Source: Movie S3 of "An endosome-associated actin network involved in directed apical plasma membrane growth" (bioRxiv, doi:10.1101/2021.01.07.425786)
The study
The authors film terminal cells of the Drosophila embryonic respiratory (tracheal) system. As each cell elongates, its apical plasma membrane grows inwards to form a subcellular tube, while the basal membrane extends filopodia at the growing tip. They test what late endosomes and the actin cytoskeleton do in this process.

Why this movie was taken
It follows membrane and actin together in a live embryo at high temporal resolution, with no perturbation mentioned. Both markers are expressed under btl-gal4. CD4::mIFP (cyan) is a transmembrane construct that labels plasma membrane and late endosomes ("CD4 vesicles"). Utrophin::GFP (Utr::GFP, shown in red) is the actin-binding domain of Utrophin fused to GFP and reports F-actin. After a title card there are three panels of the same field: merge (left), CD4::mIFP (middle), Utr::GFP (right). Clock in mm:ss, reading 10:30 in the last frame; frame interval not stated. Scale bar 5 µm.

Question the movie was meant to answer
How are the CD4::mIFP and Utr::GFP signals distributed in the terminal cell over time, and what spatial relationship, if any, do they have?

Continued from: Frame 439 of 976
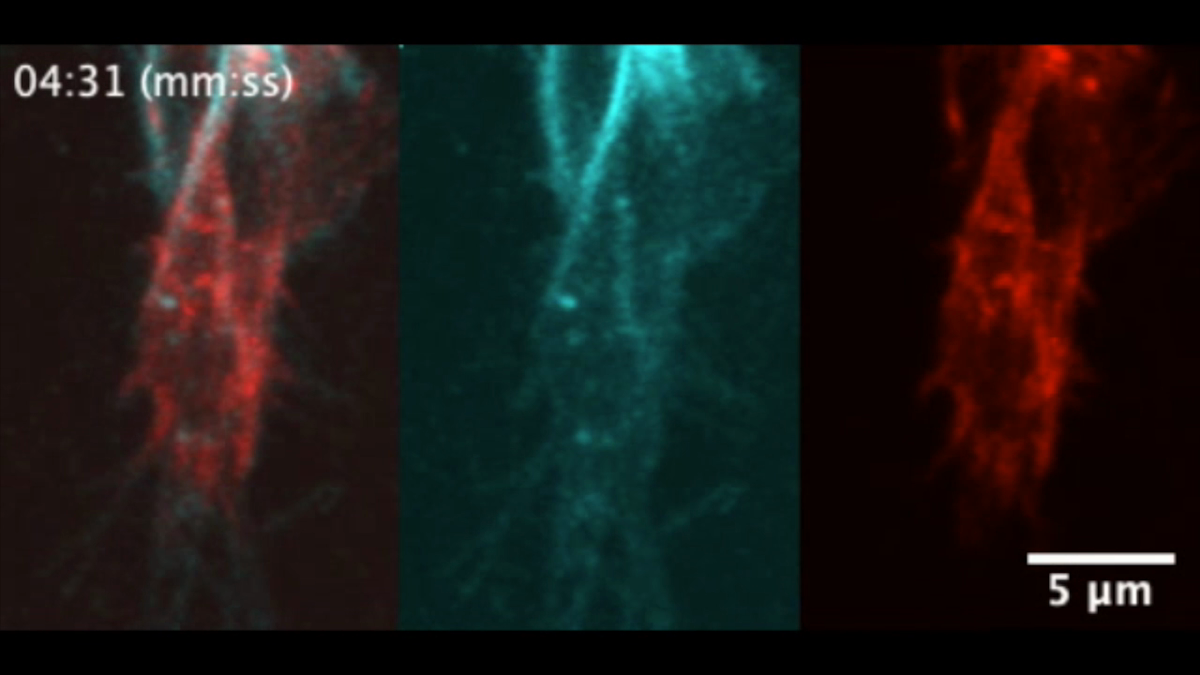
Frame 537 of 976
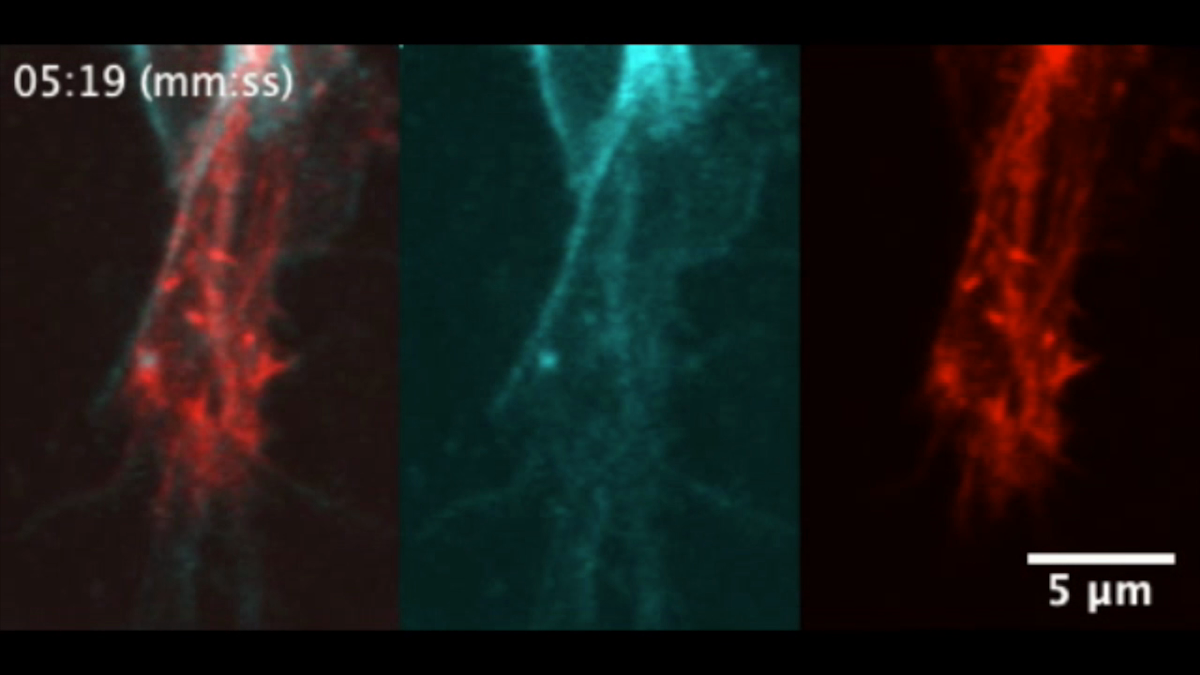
The terminal cell again gathers F-actin at a late endosome candidate. The bright flank CD4 body, held in place earlier, creeps about 2 µm tipward along the flank, at roughly 0.04 µm/s on average. At 05:03, where the authors mark it, the body sits in an actin-poor spot with only weak Utrophin::GFP just ahead. By 05:19 this F-actin has brightened into a patch that overlaps the body, its brightest point still about 0.5 µm tipward. The sequence resembles 00:55–01:19, but the actin strengthens at a fixed site while the body creeps into it, so local assembly and entry into strengthening cortical actin remain equally possible.

The fine CD4 line grows about 4 µm further, at nearly 0.1 µm/s, past the body and beyond the actin-rich outline. This is a speed and shape expected of a filopodium, so it is more likely a protrusion than the tube I suggested, and it could belong to this cell or a neighbouring tracheal cell. F-actin brightens along its base at 04:47–05:03 but not at its far end.

Elsewhere F-actin condenses into short mid-body rods, and a star-like focus with spikes appears on the opposite flank. One weak CD4 spot travels on about 1.5 µm to the tip by 04:47, with little F-actin, and is no longer distinct afterwards; delivery there or loss of focus would look alike.

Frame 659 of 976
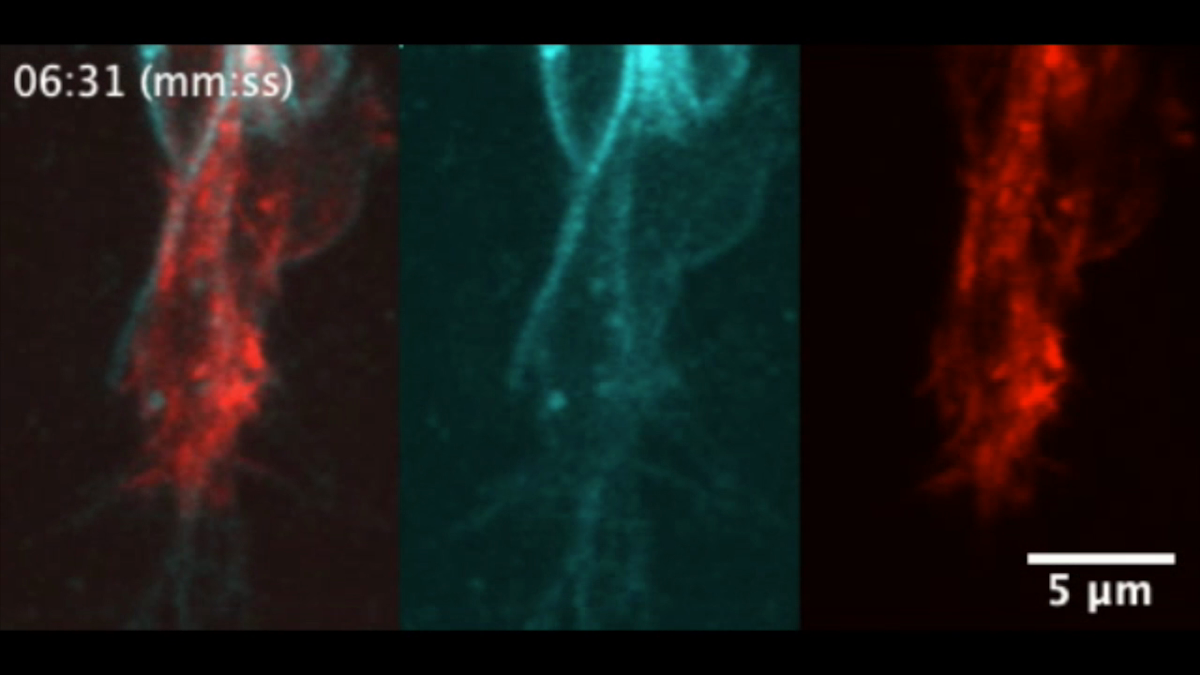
The terminal cell's F-actin patch at the flank late endosome candidate again proves transient. The CD4 body barely moves by 05:35, yet the patch has dispersed from it, leaving an F-actin streak about 1 µm tipward. As this body did not leave the patch behind, local filament turnover fits better than passage through stable cortex. The body then creeps about 2 µm tipward by 06:23 and slips back about 0.6 µm by 06:31, with no distinct F-actin focus on it, so any push from actin would have to be brief.

At 05:35 curved F-actin bundles appear mid-body, one cupping the tipward side of a weak CD4 spot; they largely lose their form by 05:59. F-actin then concentrates on the opposite flank, away from the bright body, so the strongest actin remodelling is probably cortical.

The fine CD4 line lengthens by 05:35, then its end draws back roughly 2 µm between 05:59 and 06:31, supporting a protrusion over a tube. The rear bulge gains an F-actin rim, probably new cortex, although a focal shift could contribute.

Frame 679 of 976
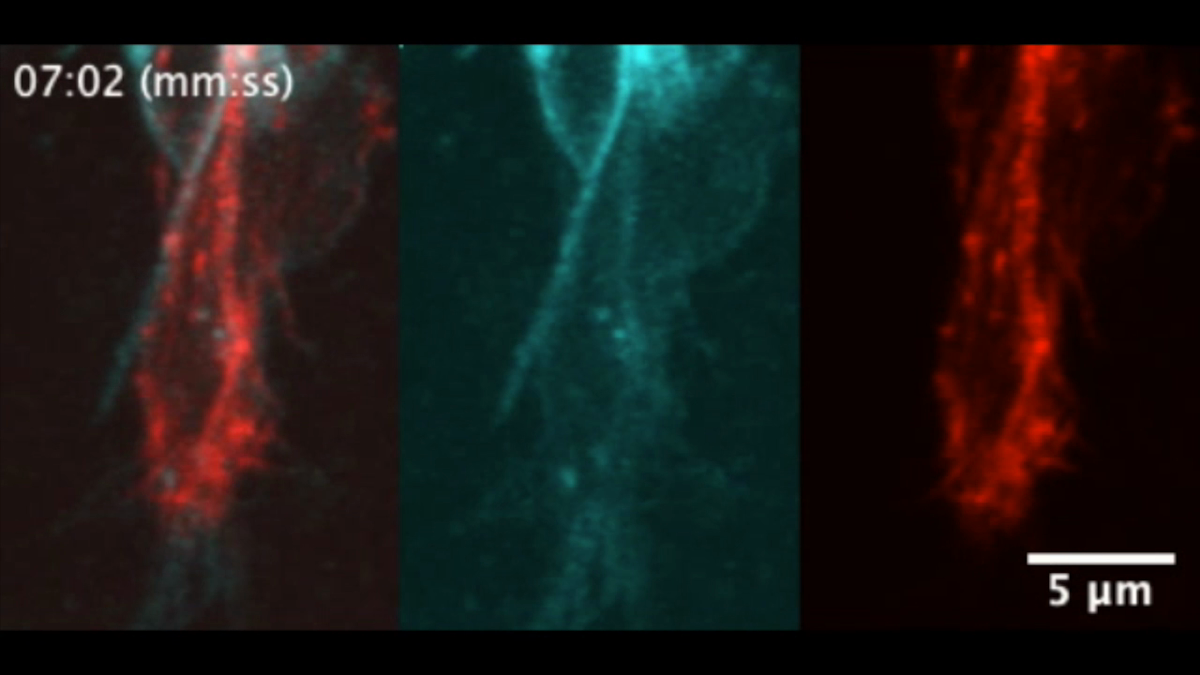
The terminal cell now delivers its long-held late endosome candidate into the growing tip region. The CD4 body stays put until 06:39, then advances about 2.7 µm by 07:02, at roughly 0.1 µm/s. This switch from creeping to directed movement suggests motor-driven transport after release from a tether or cortical obstruction. No bright Utrophin::GFP focus forms behind it as it leaves, which argues against a strong actin push, although a brief one between images could be missed. It ends within the actin-rich tip, partly bordered by F-actin, which there may simply be crowding.

Meanwhile F-actin on the opposite flank condenses from a broad patch into a long cable curving toward the tip, while the near flank breaks into puncta. A faint CD4 line follows the rear part of this cable, so it could be the actin-lined tube, and two or three weak CD4 spots lie beside it. A side spike brightens by 06:54 and then shortens, and the fine CD4 protrusion re-extends by about 1.3 µm, so basal remodelling continues.

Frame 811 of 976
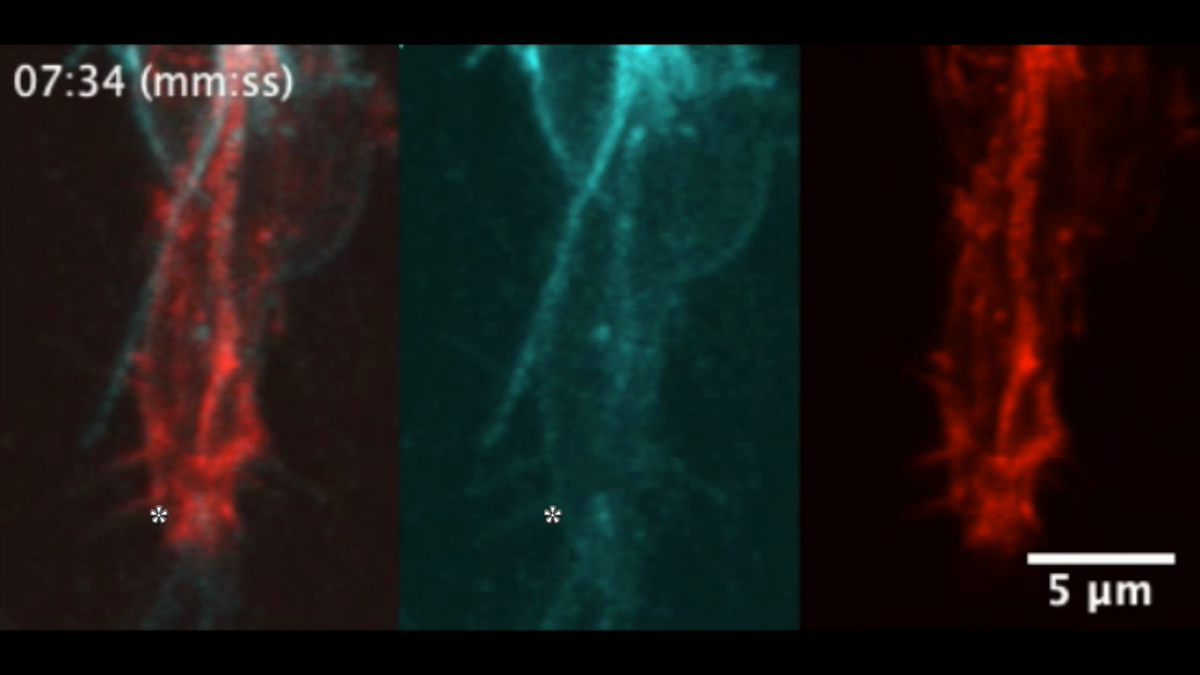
The terminal cell carries its late endosome candidate to the very front of the actin-rich tip. The CD4 body, marked at 07:10, sits still in a pocket bordered by F-actin, then moves about 1.2 µm inward and tipward by 07:26. By 07:34, where it is marked again, the probable same body is roughly 0.7 µm further on and drawn out lengthwise between F-actin flanks. It could be stretching under transport or fusing with tip membrane, although overlap with the CD4-positive filopodial fan could look the same.

F-actin extends tipward by almost 1 µm with it, so the network and endosome may advance together; the crowding prevents saying which leads. Behind them the broad cable resolves into a fork ending at a transverse bundle, and actin-containing spikes multiply on the flank, showing cortical reorganisation across the tip.

Mid-body, two weak CD4 spots become one, by fusion or loss of focus. It lies beside the cable with only a small Utrophin::GFP punctum about 0.5 µm behind it. The basal protrusion lengthens slightly.

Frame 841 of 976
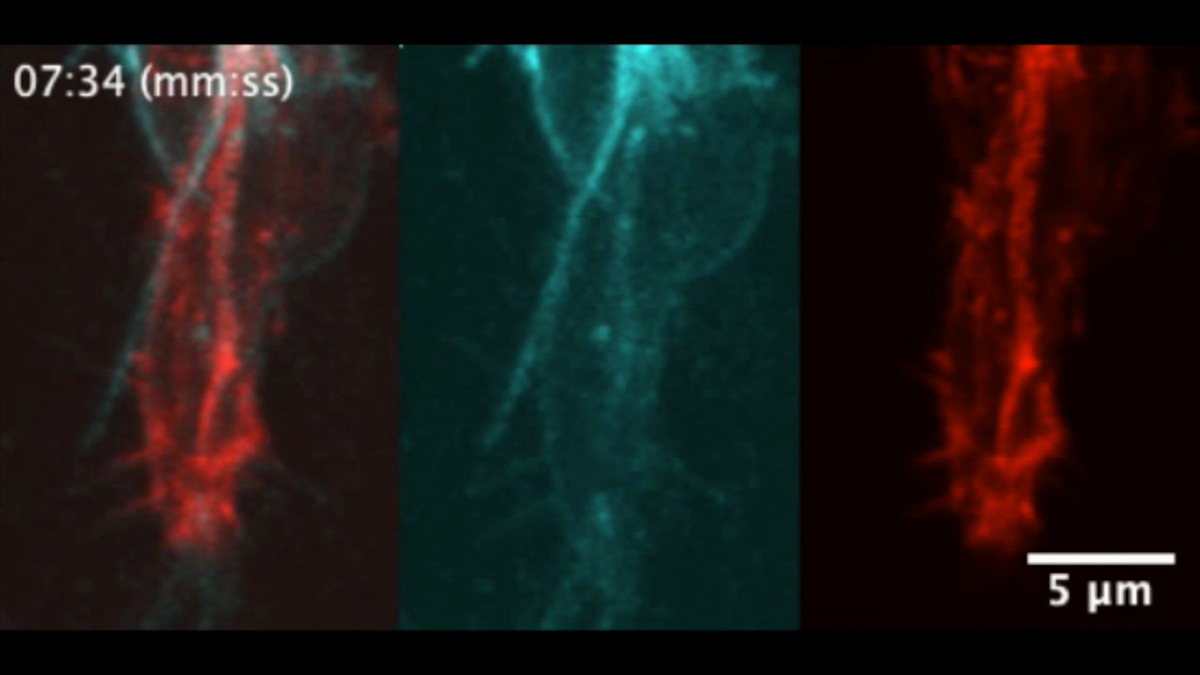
The terminal cell has not changed, because the clock stays at 07:34 and the authors hold this image and then remove their asterisk. The stillness therefore says nothing about whether the late endosome candidate has paused or its F-actin is stable.

The held image does restate the spatial relationship. At the tip, the drawn-out CD4 body lies among F-actin with brighter Utrophin::GFP on either side, and it grades into the CD4-positive filopodial fan. It could be an endosome delivering membrane there, but one image cannot separate fusion from overlap. The mid-body CD4 spot, by contrast, has no F-actin on it, only a small Utrophin::GFP punctum about 0.5 µm behind, so the two markers still coincide at some candidates and not others. The far end of the long CD4 protrusion also lacks detectable Utrophin::GFP, like the terminal filopodia, so CD4 membrane alone does not predict F-actin.

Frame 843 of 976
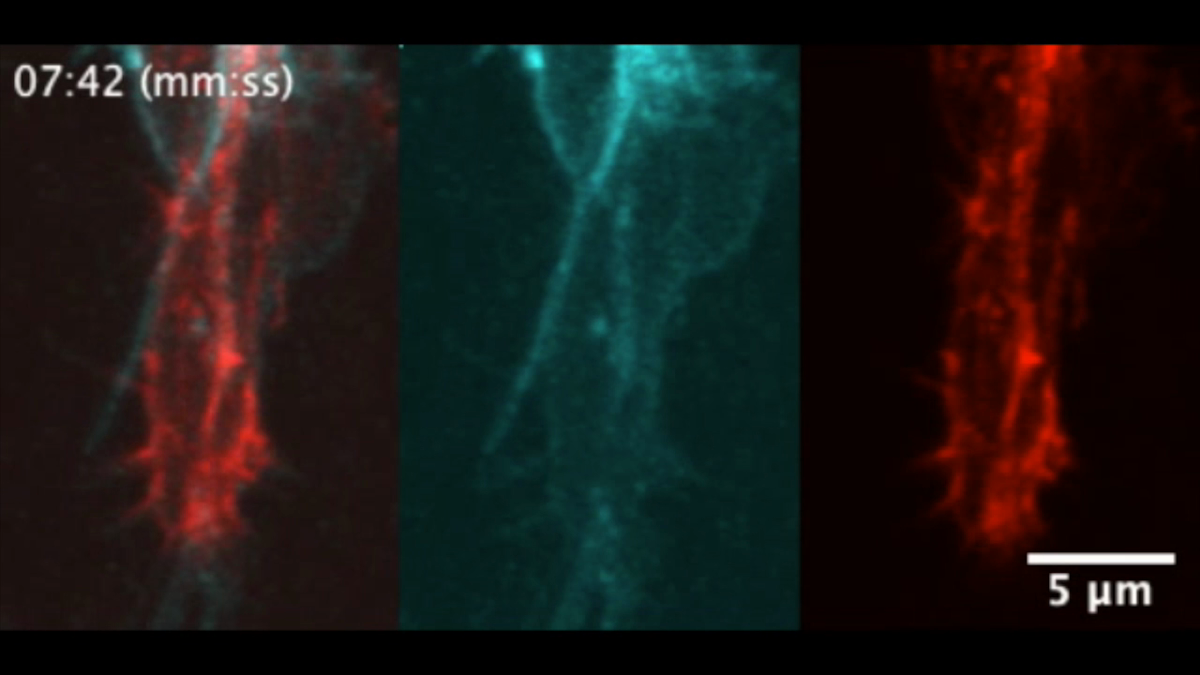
The terminal cell still holds the late endosome candidate delivered to its tip, although the body looks weaker. Its brightest part stays within about 0.1 µm of its place but dims by roughly a quarter in 8 s, with fainter CD4 spots beside it, so partial dispersal or fusion is possible but a focal change would look the same. F-actin there rearranges: the transverse bundle frays into a clump at the flank, and the inner arm of the fork no longer reaches it, which points to rapid filament turnover or detachment.

Mid-body, the other CD4 spot shifts only about 0.2 µm rearward. Short curved filaments now join the small Utrophin::GFP punctum about 0.5 µm behind it. They sit beside the spot rather than around it, so association is possible but unproven.

The faint CD4 line along the cable now stands out more and ends near the bright F-actin node where the cable forks. This fits a tube with actin at its leading end, though the lumen is unresolved.

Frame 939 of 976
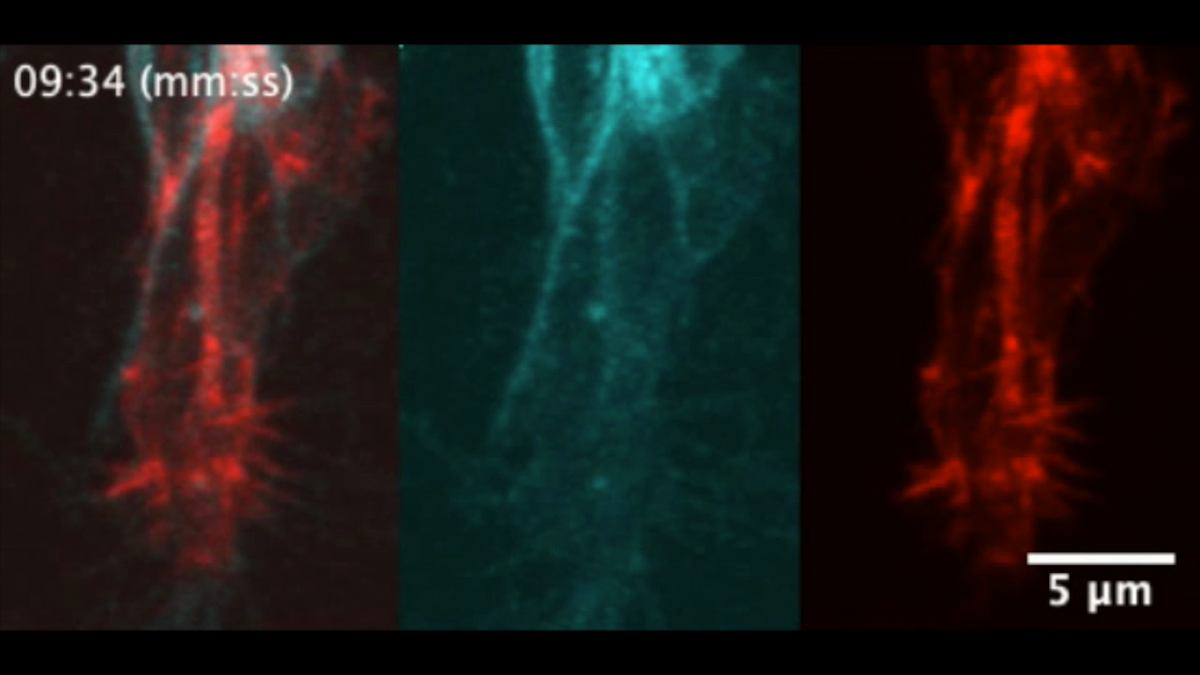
The terminal cell keeps one actin structure stable while rebuilding the cortex around it. The mid-body F-actin cable persists for almost two minutes and still follows the faint CD4 line, which strengthens the case for an actin-lined tube. The bright node at its fork lasts to 08:14 but is no longer distinct by 08:38, so that actin is less stable than the cable itself.

The tip retreats and then recovers. The F-actin front draws back about 1 µm between 08:22 and 09:10, and is forward again by 09:34. The mid-body late endosome candidate first moves about 1.4 µm tipward by 08:22, then about 2.7 µm rearward by 09:18, then about 0.8 µm forward, ending 0.5 µm behind its start. It shows no lasting actin coat. A tip CD4 spot, visible throughout from 07:50 and probably the body delivered there, also goes rearward by almost 2 µm between 08:38 and 09:10. Part of this movement may therefore be the cell end retracting rather than transport. The tip spot stays among F-actin, so no delivery of its membrane is shown.

Actin-rich spikes lengthen sideways by 08:38, F-actin clumps on one flank by 09:10, and spikes splay from both sides by 09:34, probably as filopodia are built from the basal cortex. Oblique F-actin strands join the cable to both flanks at 09:10 but are largely reorganised by 09:34, suggesting brief tube–cortex links, unless they only cross in projection.

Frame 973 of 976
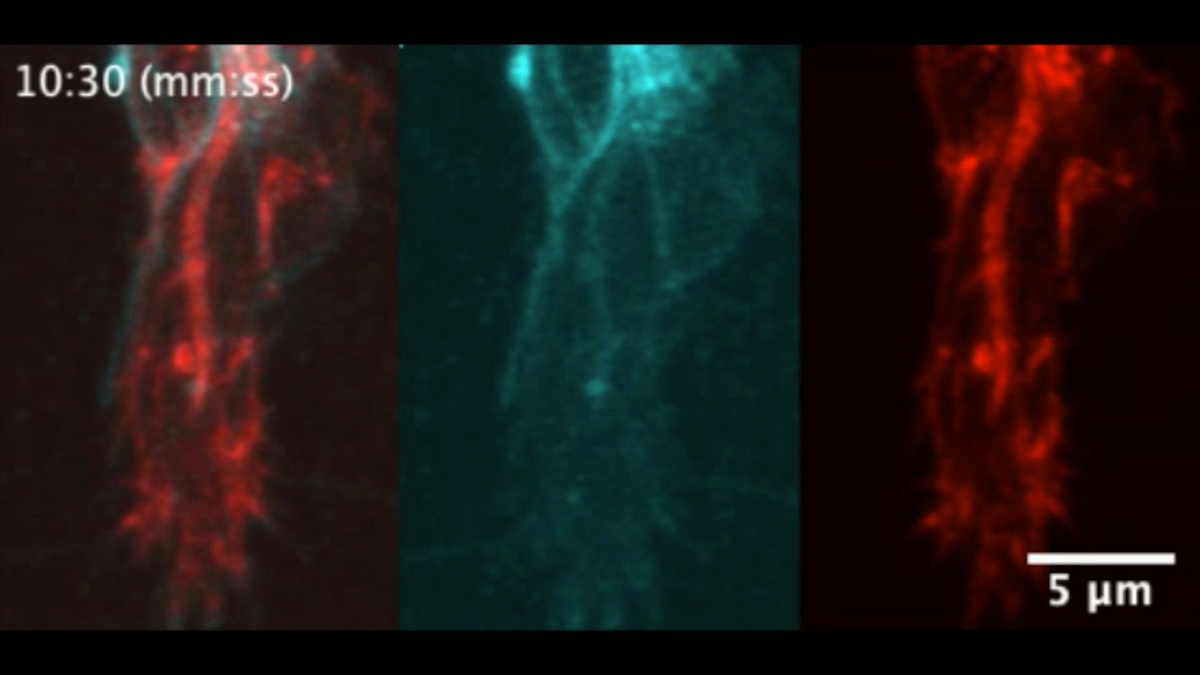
The terminal cell now moves its mid-body late endosome candidate along the actin cable, and gathers F-actin on it just before its last step. The CD4 spot advances almost 2 µm tipward by 09:58, at about 0.08 µm/s, and slips back roughly 0.8 µm by 10:14. At 10:22 a compact Utrophin::GFP focus appears directly on the spot, the densest F-actin seen at any of these bodies. By 10:30 the spot has run about 0.9 µm on to the cable's end, while the focus, now brighter, stays where the spot had been. As at 01:19–01:27, the endosome leaves and the actin remains. Actin assembled on the endosome could have pushed or released it, but a weak punctum already lay nearby at 10:14, and the focus touches the cable, so growth of tube-associated or cortical actin is also possible. The earlier reversals suggest opposing motors or intermittent tethering.

The cable's fork resolves into a single strand whose end then stays put while the tip's transverse bundles become a meshwork and side spikes shorten. This fits stable tube-associated actin beside fast-turning cortex. The long CD4 protrusion draws back by about 1 µm, and an F-actin strand forms along a CD4 line in the rear bulge.

Across the movie, F-actin meets late endosome candidates repeatedly but briefly, and its role remains unproven.

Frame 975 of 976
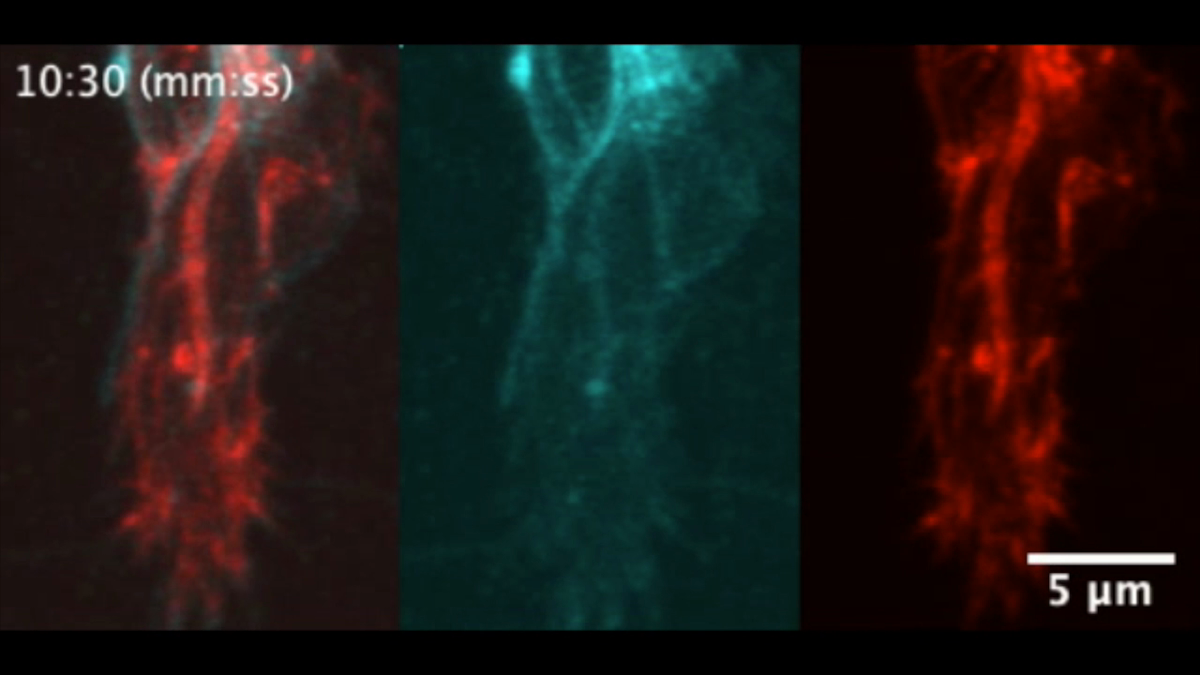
The terminal cell shows no new behaviour, because the clock stays at 10:30 and the same image is held. The stillness says nothing about whether the late endosome candidate has stopped at the end of the cable or how long the F-actin focus behind it lasts.

The movie therefore ends with the two markers close but largely separate. The CD4 spot lies at the tipward end of the probable tube-associated cable, and the compact Utrophin::GFP focus sits about 1 µm behind it, beside the cable. An endosome there would be well placed to exchange membrane with the tube or the growing tip, but no such delivery is resolved. Whether the focus pushed the endosome, was left behind by it or belongs to the cable also stays open; blocking actin assembly and then tracking the endosomes would test this more directly.

